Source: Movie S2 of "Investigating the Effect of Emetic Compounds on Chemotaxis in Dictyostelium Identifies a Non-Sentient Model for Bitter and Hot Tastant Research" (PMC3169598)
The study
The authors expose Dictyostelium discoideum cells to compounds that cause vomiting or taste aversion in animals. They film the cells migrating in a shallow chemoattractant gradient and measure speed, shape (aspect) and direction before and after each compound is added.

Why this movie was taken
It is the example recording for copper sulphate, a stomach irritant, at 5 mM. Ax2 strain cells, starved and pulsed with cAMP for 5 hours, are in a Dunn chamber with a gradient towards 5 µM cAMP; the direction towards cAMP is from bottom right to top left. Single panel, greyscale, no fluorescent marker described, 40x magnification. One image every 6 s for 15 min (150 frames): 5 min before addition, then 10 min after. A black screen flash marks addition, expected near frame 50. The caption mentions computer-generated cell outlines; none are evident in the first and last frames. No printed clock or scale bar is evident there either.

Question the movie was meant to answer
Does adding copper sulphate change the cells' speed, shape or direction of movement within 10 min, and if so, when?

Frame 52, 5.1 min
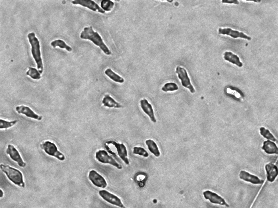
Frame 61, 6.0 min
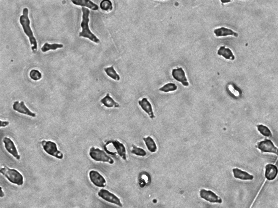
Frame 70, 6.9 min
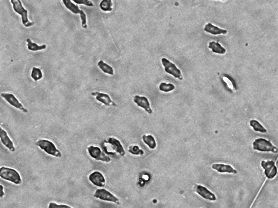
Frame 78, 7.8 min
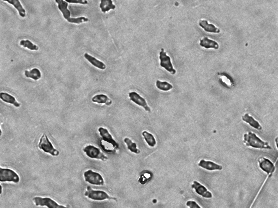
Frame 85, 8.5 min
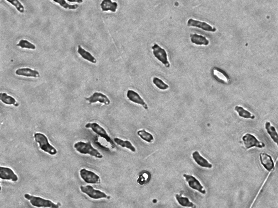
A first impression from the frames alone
Two-phase slowing: a fast shared pause, recovery, then lasting arrest. Frames and earlier tracking: median speed halves within the first minute after the flash. Many cells shorten together and grow short points, most regain fronts by 7-8.5 min, and a lasting decline begins at about 8.5-9.4 min. Inference: one progressive poison would not easily give a recovery in between, so two causes may overlap. The early one could be flow, a disturbed cAMP gradient or a cringe-like actin response; the later one could be copper entering the cells. The addition itself may explain the early phase.

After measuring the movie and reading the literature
Amoebae pause at dosing, recover, then stop
When copper solution is added, the field of crawling amoebae slows within seconds, picks up about a minute later and then stops for good; the paper's own graph already shows both steps, and the first, which only about half of the cells show individually, is more likely a handling effect than a drug effect.

Dictyostelium cells crawling toward cAMP were dosed with copper sulphate at five minutes. The first reader saw a quick shared slowdown, a recovery and then a lasting stop. In the population mean that sequence is there. Cell by cell it is weaker than claimed.

The key test, a buffer-only addition, does not exist among the movies, so causes are untested. The wider cell-by-cell test came out mixed: 13 of 19 cells slowed (p=0.13), 12 of 19 sped up again (p=0.02), and 9 of 19 did both. In the untreated Movie S1, 5 of 11 did both, and its mean speed also dipped at similar frames. Movie S1 never shows lasting arrest.

For the sequence: median speed is 10.9 px/min before the cut, 2.8 in frames 54-57, 9.3 in frames 65-70 and 1.9 by frames 100-110; patch matching gives the same order. Displacement is normal from frame 50 to 52 and small from 52 to 54, so the slowing begins within about 12 s. Nine of ten isolated cells became rounder (p=0.004), though rounding had not clearly reversed by frame 71. Drift, focus and frame repeats do not explain it.

What might cause the first phase? Right after addition a suspended speck is swept 19.8, 12.0, then 6.7 px per frame, away from the cAMP source, and rests within about 30 s. This is one speck; a search found no second. The 10 µL drop contains 5 µM cAMP and goes into the outer well, so shear, extra cAMP or both may have reached the cells. Shear pulses do cause fast transient signalling in this species. A handling effect is the likeliest reading; a chance fluctuation is the main rival.

The final stop tends to come first on the side facing the outer well: from frame 88, 8 of 9 source-side cells are below 4 px/min, against 4 of 10 on the far side (p=0.04). From frame 82 the difference is not significant (p=0.11), nor are arrest times (p=0.10). Gradual delivery of copper fits but is not shown.

The source paper already plots both phases. Figure 4 shows aspect and speed dropping at addition, recovering by about 7 min, then falling. The text says only that cells slowly stop. Figure 6 compares first and last five minutes, which hides the early phase. In another assay the authors attribute a small control dip to handling.

Verdict: a population-level time course already in the source figure, undiscussed and probably ordinary. Its use is a warning: early changes after addition need a mock addition beside them.

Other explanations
A. Direct fast copper response that adapts. For: within 12 s, and inward flow could carry some copper. Against: cells recover while copper should be rising; denatonium, dosed much further above its IC50, drops speed without recovery (Figure 5A). About 10%.

B. Spontaneous population fluctuation. For: S1 halves its patch speed at similar frames; 5 of 11 S1 cells slow and recover, versus 9 of 19 here; main also dips to about 7 px/min before addition. Against: the mean dip is deeper than any pre-addition window and begins at the addition; aspect falls in 9 of 10 cells; Figure 4 shows the step in 124 cells. About 20%.

C. Imaging artefact. Against: registration, sharpness and the normal 50-to-52 displacement. For: a brightness transient after the cut (168.9 to 163). Under 3%.

D. One progressive poison with no recovery. For: 7 of 19 cells do not speed up. Against: 12 of 19 do (p=0.02), and Figure 4B. About 5%.

E. Osmotic step: inseparable from flow, counted within handling.

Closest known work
Nearest: PMC3169598 (source, opened). Same experiment; Figure 4 plots both phases. Left as new: only the speck flow after addition (1 speck) and the suggestive source-side-first stop.
PMC8415421 (passages read): a 2-s shear pulse gives rapid transient Ras and cytoskeletal responses in Dictyostelium. Same: brief flow, transient response. Differs: strong controlled shear, reporters, no copper, no halt measured in the passages I read.
PMC3597604 (passages read): EGCG slows cells in a Dunn chamber; present from the start, so no addition transient.
PMC12390135 (one passage): copper delays aggregation by hours.
PMC5770829 (passages): copper, growth and infection; no acute motility found.
PMC3919814 and PMC7007555: listed, not opened.

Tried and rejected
Drift, refocus and repeated frames (rejected). Shared single-cell pause as a general rule: not supported (9 of 19). Early aspect recovery: not found (5 of 9, p=0.65). Cringe-like retraction: protrusion fell more (0.60 to 0.37) than retraction (0.63 to 0.50), which fits a stall better, but masks are coarse. More specks to confirm flow: none found. Per-cell arrest time against position: p=0.10. S1 as a clean negative: it is not. Absolute aspect is below the paper's because masks include the halo. One drift script and one summary script failed and were rerun.

